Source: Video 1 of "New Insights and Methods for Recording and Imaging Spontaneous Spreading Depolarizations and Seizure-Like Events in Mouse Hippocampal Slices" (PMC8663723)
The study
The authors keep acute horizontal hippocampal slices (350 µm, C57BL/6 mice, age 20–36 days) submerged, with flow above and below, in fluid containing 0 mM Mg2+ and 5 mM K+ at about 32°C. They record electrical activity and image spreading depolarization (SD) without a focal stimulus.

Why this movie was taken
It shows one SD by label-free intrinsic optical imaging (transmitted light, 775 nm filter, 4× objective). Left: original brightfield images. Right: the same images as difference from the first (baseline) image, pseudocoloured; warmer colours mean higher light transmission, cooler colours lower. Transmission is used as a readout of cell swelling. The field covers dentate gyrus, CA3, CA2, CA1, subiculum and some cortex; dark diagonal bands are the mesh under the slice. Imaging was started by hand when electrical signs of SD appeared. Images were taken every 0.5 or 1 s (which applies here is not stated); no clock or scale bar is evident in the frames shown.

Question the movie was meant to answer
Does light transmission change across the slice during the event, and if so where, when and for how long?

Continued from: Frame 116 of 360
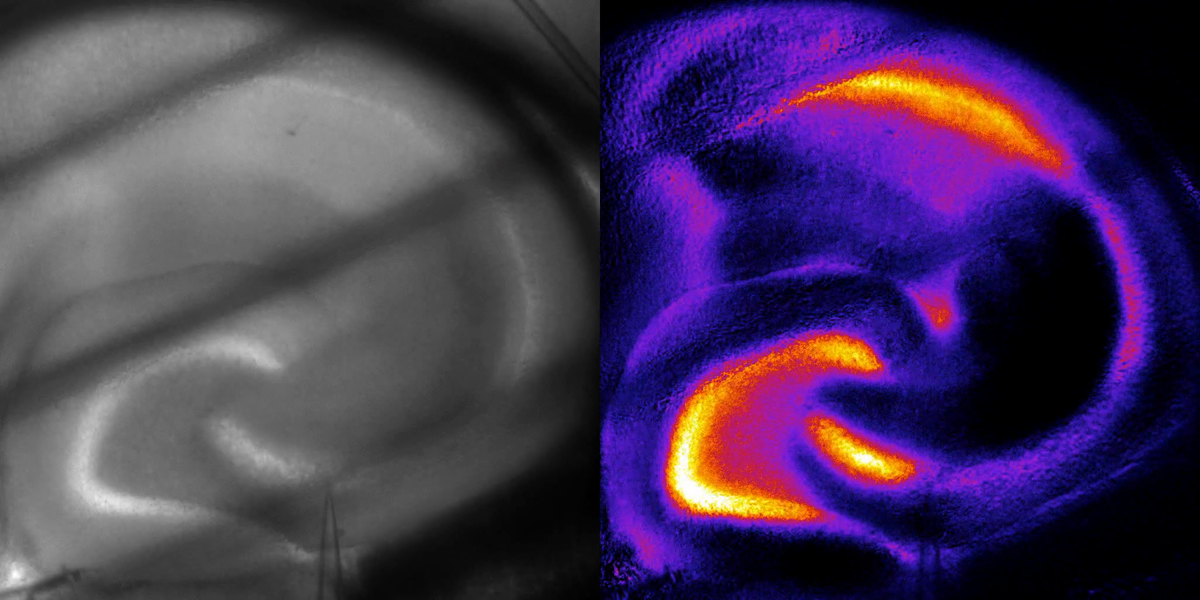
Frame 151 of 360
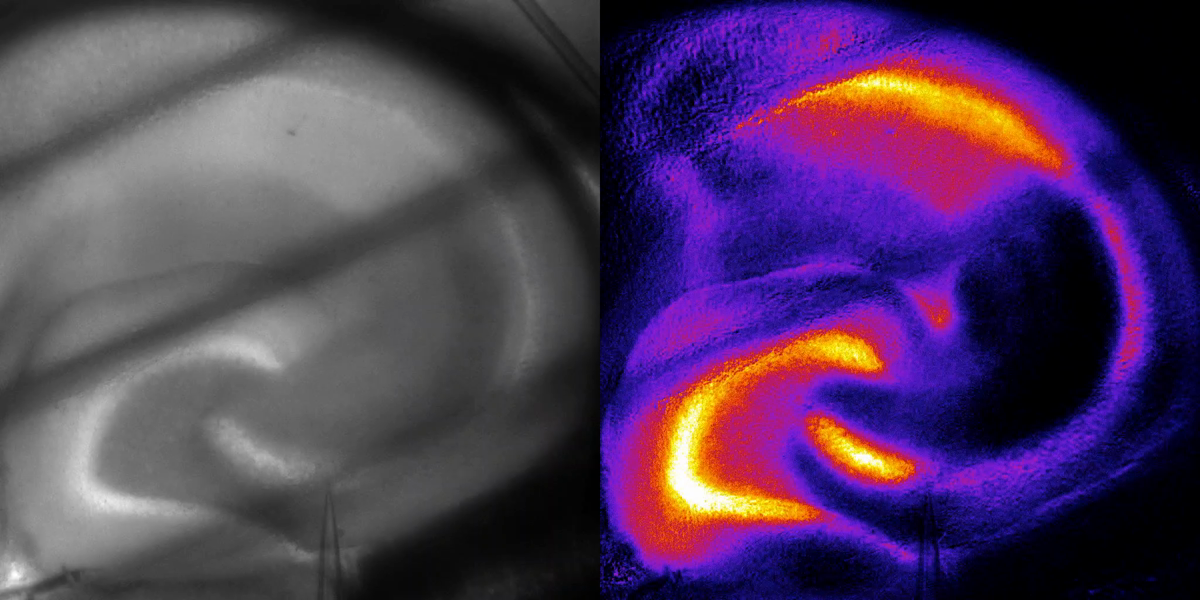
With no front left to follow, the slice is in a slow aftermath in which dendritic layers gain transmission together, gradually and without a travelling edge. CA1 dendrites beneath the cell-body strip, which never fell below baseline, climb again. The molecular layer of the crest and upper blade goes from near baseline to strong signals, though the mesh shadow dims part of that blade. Lower-blade dendrites nearest the granule cells and the subicular zone also rise clearly from about baseline.

This second rise is more than a return to rest: beads are probably resolving, which cuts scattering and unmasks lasting swelling of dendrites or astrocytes. Delayed astrocyte swelling from K+ and glutamate uptake could add to it. The crest has gained more than the upper-blade tip despite being invaded later, so the order of invasion does not set this phase.

Dendrites around the CA3/CA2 bend take part too. In the brightfield images, the area lying below baseline shrinks by about half, mainly on the fissure side, although the difference image still shows most of it as dark because it bottoms out near baseline. The fissure core has almost stopped fading, and the strip toward the subiculum fades slightly, perhaps clearing ions and water. Granule, CA3 and CA1 cell-body layers still show no clear volume recovery.

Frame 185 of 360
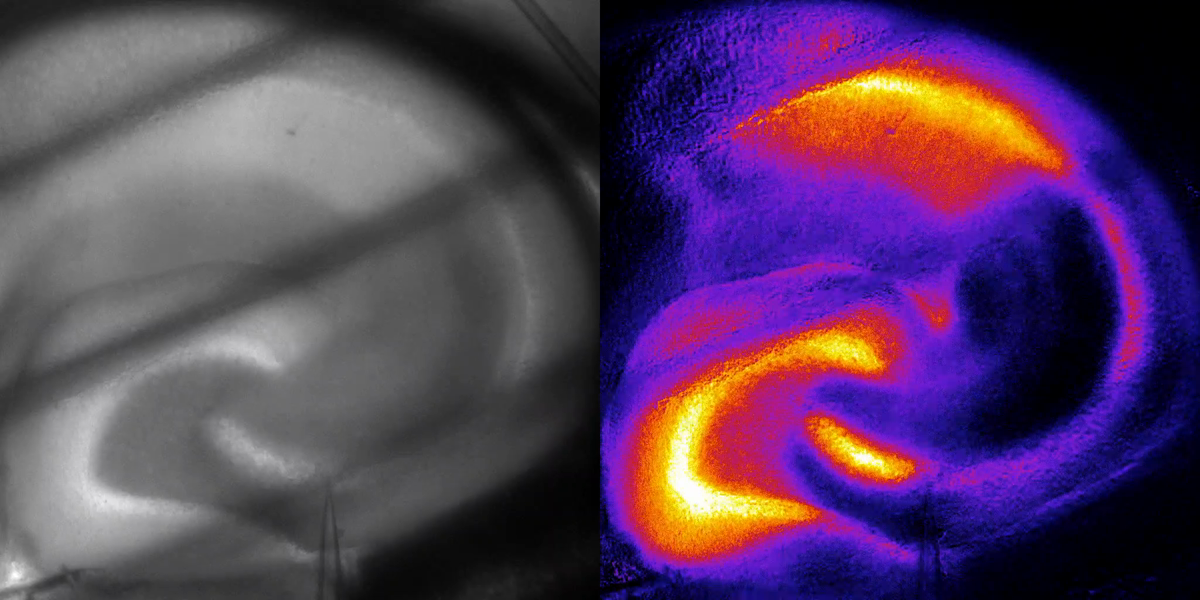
The slow recovery phase continues and is now plain in the dendrites around the CA3/CA2 bend, the zone that had stayed darkest. Most of this zone has climbed past baseline from the side nearest the fissure, and only a thin crescent beside the cell bodies and toward CA3 remains slightly below it. Distal and middle dendrites are therefore probably losing their beads ahead of proximal ones.

CA1 dendrites beneath the cell-body strip keep climbing, so the contrast between dendrites and somata shrinks. Lower-blade dendrites, the last to be invaded, now gain most in the dentate, the upper blade gains less, and the crest is near its plateau. The rise has no travelling edge, fitting local restoration of structure combined with persistent dendritic or astrocytic swelling, rather than a second depolarization.

The fissure core holds its level while its surroundings brighten, and cortex beyond the subicular rim fades, which argues against uniform lamp drift. CA3 and CA1 cell-body layers and the thin strip around the bend hold or gain slightly. Granule cells have levelled off at the crest while those of the blades still brighten, so somatic recovery is still missing.

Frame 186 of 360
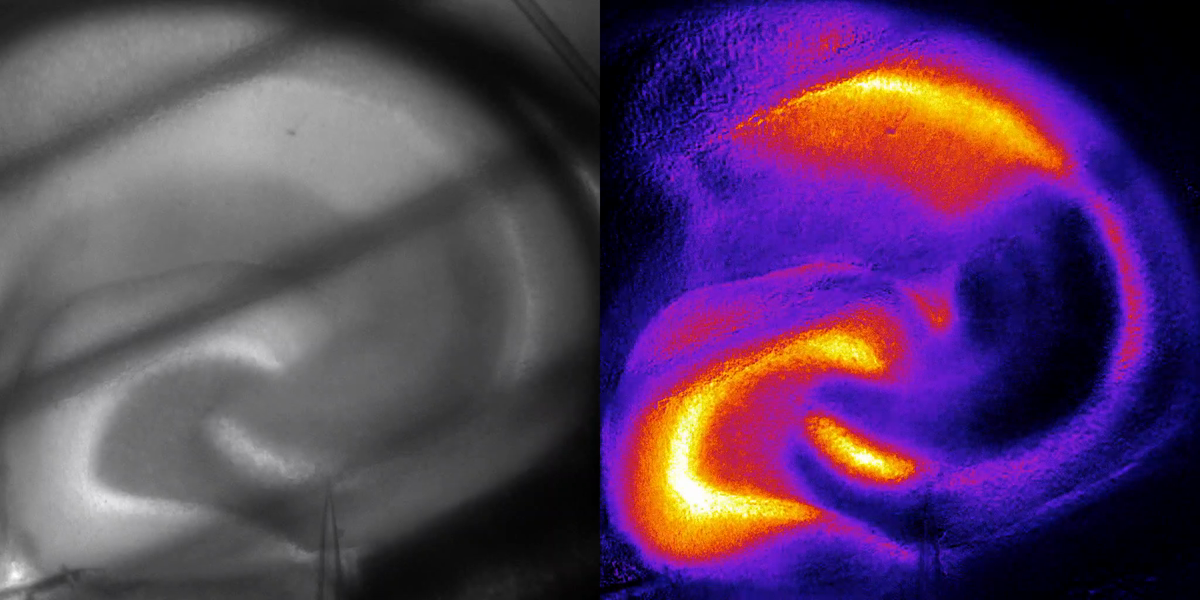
The slice did not visibly change over this single frame step, at most a second of tissue time. The dendrites around the CA3/CA2 bend keep the same pattern, somewhat lighter toward the fissure and darkest beside the cell bodies, and any lightening within that zone is no larger than frame-to-frame flicker. The CA1, CA3 and granule cell-body layers, the dentate molecular layer and the small fissure core all hold their levels.

This stillness shows how slow recovery is compared with invasion, when a front recruited fresh tissue within a few frames. Depolarization spreads regeneratively, whereas clearing ions and water and reshaping beaded dendrites probably depend on pump and transporter work that takes much longer. No new front or abrupt rise appears, so nothing here suggests a second spreading depolarization.

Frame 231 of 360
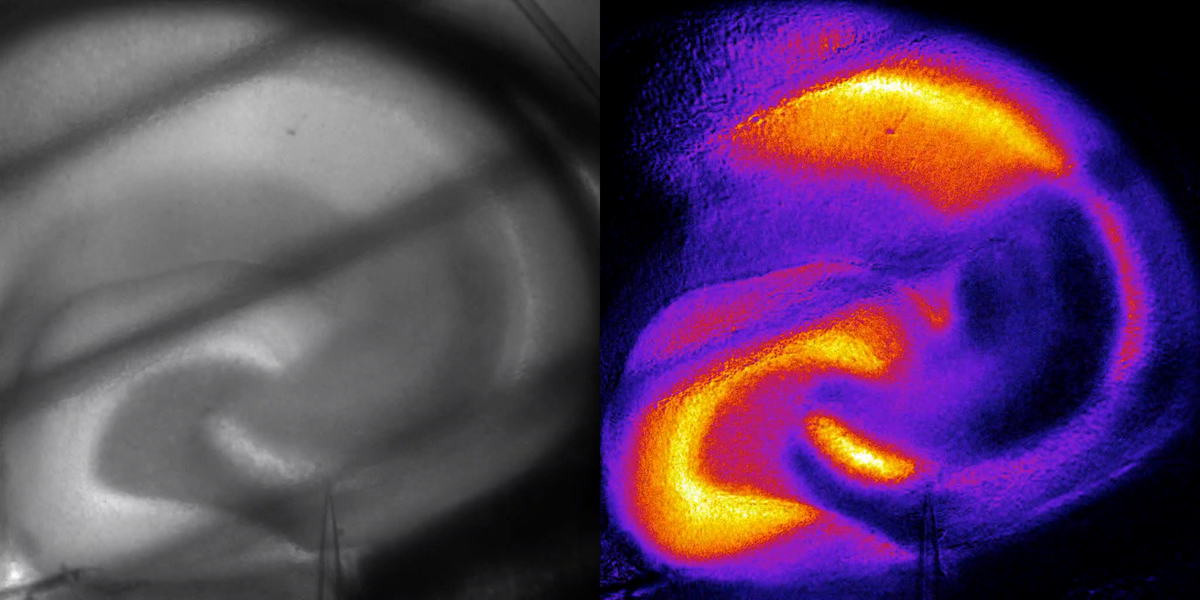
The slice remains in slow recovery, but granule cell bodies now show what may be their first volume loss. Their signal eases gradually at the crest and more slightly along the upper blade, while lower-blade granule cells hold level and the molecular layer around the crest stays high, so the contrast between somata and dendrites narrows. Pumps and transporters are probably exporting Na+ and Cl-, with water following, though altered scattering could contribute. A uniform fall in lamp output is unlikely, because CA1 dendrites keep gaining transmission beneath a cell-body strip that stays strongly swollen.

Around the CA3/CA2 bend, dendrites lighten further without a travelling edge. Essentially the whole zone is now above baseline, leaving only a relatively dim crescent beside the cell bodies and a dim patch next to the fissure core. The middle of the dendritic zone is ahead of that distal patch as well as of the crescent, so bead resolution probably varies locally rather than running simply from distal to proximal. The fissure core holds its level, and CA3 somata show no comparable loss.

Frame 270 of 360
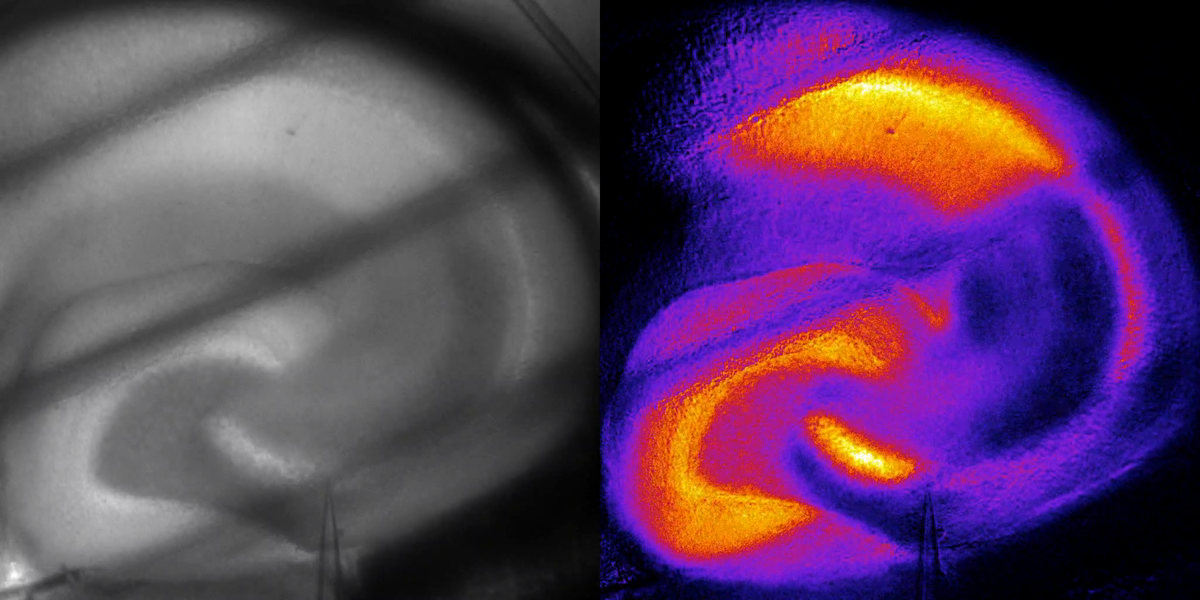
Granule cells are now clearly losing signal, which strengthens the case for volume recovery in the dentate. The granule layer dims steadily along the upper blade, around the crest and into the lower blade. The molecular layer around the crest and upper blade begins to ease too, so swollen dendrites or astrocytes there are probably also shedding ions and water, whereas outer lower-blade dendrites, the last to brighten, still hold. CA1 argues against a general loss of light: its cell-body strip dims only slightly, and its dendrites have nearly stopped climbing and hold a high plateau. CA3 somata remain strongly swollen, with at most a slight fading of their brightest core.

Dendrites around the CA3/CA2 bend move the opposite way. The dim crescent beside the cell bodies narrows and lightens gradually, and the patch near the fissure core also pales, though less than the zone between them. This zone is already above its starting level and still rising, so bead resolution alone cannot explain it; dendrites or astrocytes there probably remain swollen, and the loss of scattering unmasks it. While dentate cells shrink, the bend is therefore repeating the late rise seen earlier in the molecular layer.

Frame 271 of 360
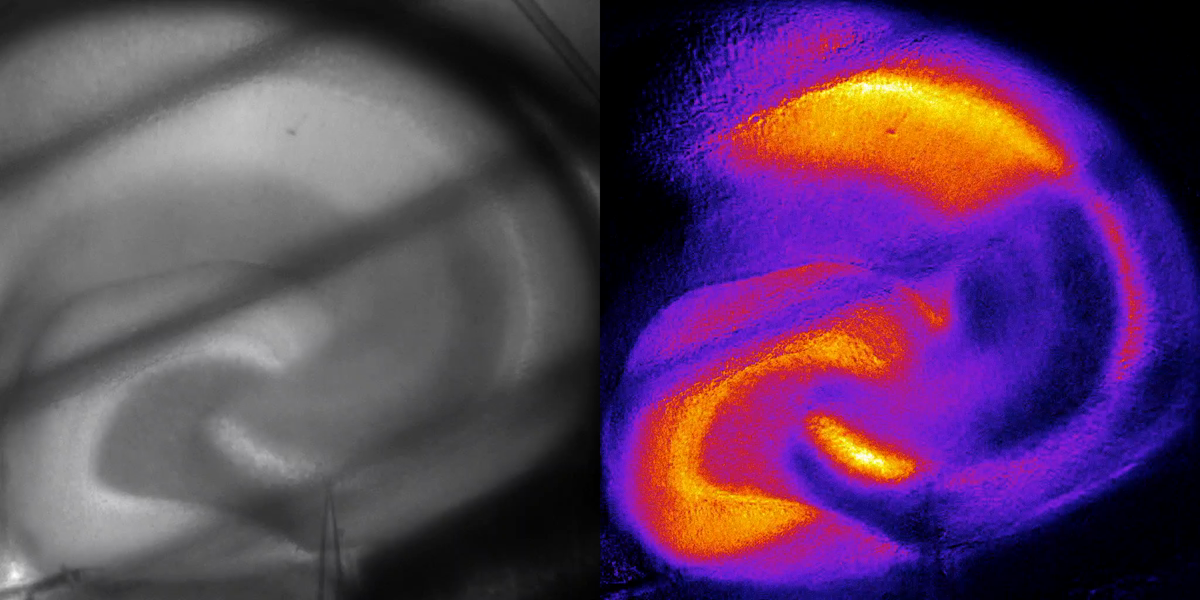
The slice did not visibly change over this single step, at most a second of tissue time. Granule cell bodies and the surrounding molecular layer keep their reduced signal, CA1 dendrites hold their plateau, and CA3 somata remain strongly swollen. Around the CA3/CA2 bend, the dim crescent beside the cell bodies and the paler patch near the fissure core keep the same outlines. The electrode's outline drops out of the difference image because the video refreshes its compression at this frame, so it reports no response of the tissue around it.

This stillness fits a recovery set by slow ion and water clearance and dendritic reshaping, so the dentate volume loss and the lightening at the bend show only over many frames. No new front or abrupt rise suggests a second depolarization.

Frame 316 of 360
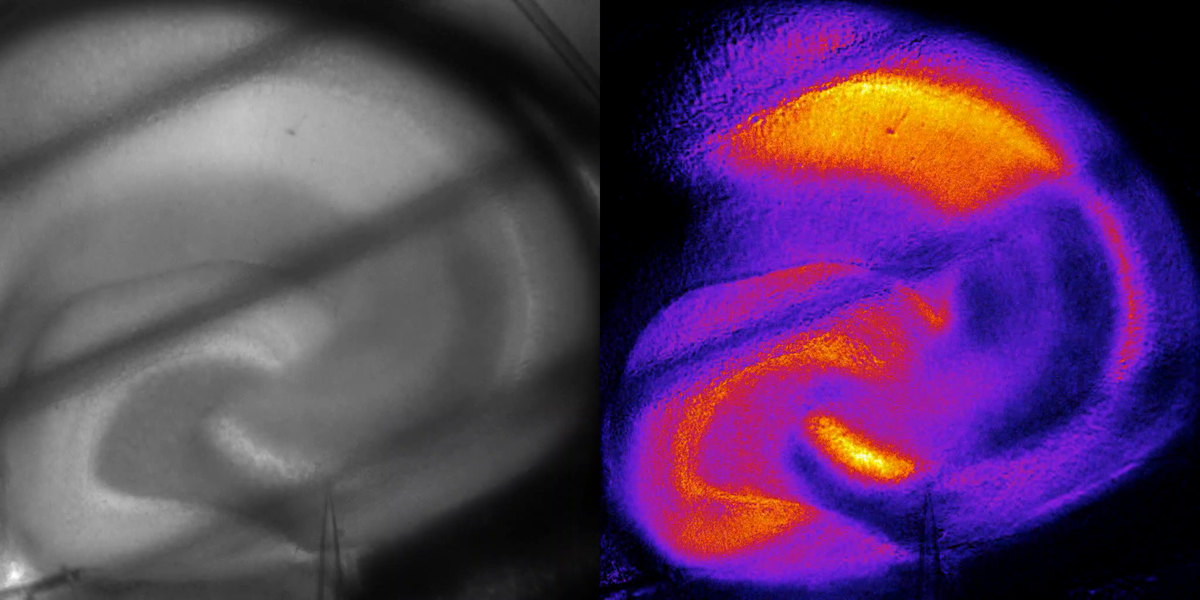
The dentate keeps losing volume, now in both its cell-body and dendritic layers. Around the crest, the granule cell layer and the adjoining molecular layer each lose a quarter to a third of their signal, so somata and dendrites or astrocytes there are probably exporting ions and water in parallel. Along the lower blade, granule cells and the dendrites beside them fall about as fast, but the outer dendrites lose only about a tenth. Granule somata remain visible as a narrow, grainy line within the dimming tissue. Renewed scattering could contribute.

CA1 may be starting the same phase: its cell-body strip loses about a tenth of its signal and the dendrites nearest it ease slightly, while deeper dendrites hold their plateau. CA3 somata lose a little from their brightest core, and the thin cell-body strip around the CA3/CA2 bend barely changes, so it is now the most stable somatic layer. The fissure core holds its level.

Dendrites around the bend still lighten, but more slowly and from above baseline, probably as the last beads resolve in tissue that remains swollen; this argues against a uniform fall in light. No new front appears, and much of the tissue remains away from baseline.

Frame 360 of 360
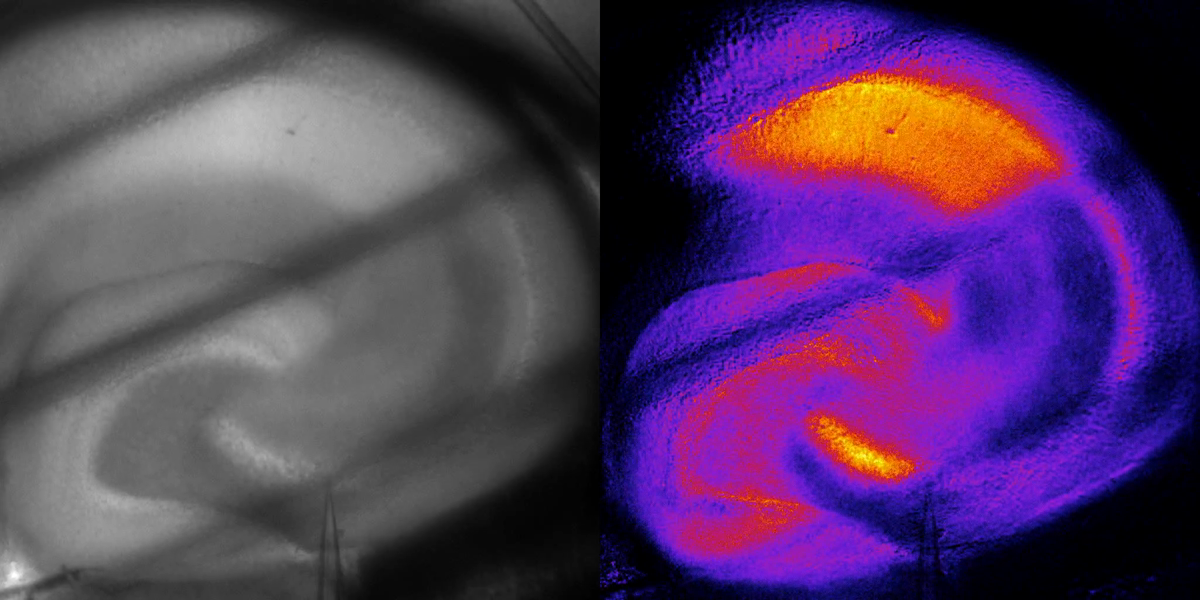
The dentate keeps leading the recovery, and the movie ends before any major cell layer is back to baseline. Granule cell bodies lose signal steadily, the layer thinning to a faint, grainy line, weakest around the crest, where about a third of the peak rise remains, and more persistent along the blades. The molecular layer beside the lower-blade somata falls faster than its outer part, so inner dendrites or their astrocytes are probably shedding ions and water first, although renewed scattering could contribute.

CA1 now follows more convincingly: its cell-body strip loses a further tenth and evens out with the dendrites beneath, whose deeper part holds its plateau. The thin somatic strip around the CA3/CA2 bend also begins to ease. CA3 somata lose about a tenth from their brightest core, yet keep roughly four-fifths of their peak rise despite early recruitment; volume recovery is therefore set by region more than by order of invasion.

Dendrites around the bend keep lightening very slowly and end above baseline, perhaps because continuing bead resolution still slightly outweighs any shrinkage. Invasion thus took far fewer frames than this incomplete recovery.

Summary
Zero Mg2+ and raised K+ make the hippocampal network hyperexcitable. In spreading depolarization, known from other work, neurons lose their ion gradients and recruit neighbours through K+ and glutamate. Times run from recording start, with both possible frame intervals given.

By frame 15 (about 7–14 s), transmission rose in CA3 and around the bend that is probably distal CA3 passing into CA2. It then spread through CA1 toward the subiculum, where the front slowed and weakened from about frame 46 and crept on as a faint rise until about frame 90 (about 45–89 s). A second front entered the dentate upper blade by frame 30 (about 15–29 s), rounded the crest and swept the lower blade at steady pace, finishing by about frame 92 (about 46–91 s). Behind the fronts, cell-body layers stayed bright while several dendritic layers lost their gain or fell below baseline, probably through beading.

Dendritic layers later rose again without a front. Granule cell signal peaked near frame 164 at the crest (about 82–163 s) and near frames 195–210 along the blades, then fell. CA1 somata followed, and CA3 kept about four-fifths of its peak rise at frame 360 (about 180–359 s).

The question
Transmission clearly changes across the slice, but the movie answers the question only partly because it does not give the full duration. Frames 15–36 show the rise in CA3, CA2 and CA1 and its approach to the subiculum; frames 30–92 show it crossing the dentate. Frames 36 and 116 show the split between bright cell-body layers and dark dendritic zones, and frames 151–360 show slow, regional recovery. CA3, CA1 and the bend remain elevated at the end, so changes there outlast the recording. The difference image bottoms out near baseline, but the brightfield images show that the bend dendrites dipped by nearly 10%, crossed baseline mostly between frames 116 and 231 and ended above it. The baseline followed electrical onset and the frame interval is uncertain. Swelling itself is inferred, since beading also alters transmission.

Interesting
1. Dendritic layers pass through a rise, a fall and a late, frontless second rise (frames 36, 116, 231). In the dentate and around the bend this ends above baseline after a dip to or below it; CA1 dendrites never dip below baseline and regain less than their first peak. Beads may resolve and unmask lasting dendritic or astrocytic swelling. In mouse cortex, beading during spreading depolarization can reverse within 3 minutes [PMC3137632], which fits this pace. The sequence is clear, the cause only moderately likely. Two-photon imaging of labelled dendrites and astrocytes during the same event would test it.

2. The dentate, invaded late, loses signal first, whereas early-invaded CA3 and the cell-body strip around the bend stay bright (frames 231–360). Regions may differ in pump capacity, Cl- loading or injury. The order is clear, the cause a guess. Extracellular K+, DC potential and extracellular volume could be measured in both regions, with longer imaging and viability dyes.

3. The subicular front slows and fades into a weak creeping rise while the dentate front continues at steady pace and strength (frames 46–90). Subicular tissue may resist recruitment. I am confident of the slowing and unsure of the mechanism. Raising K+ locally, with K+ electrodes and glutamate imaging along each path, would test its threshold.

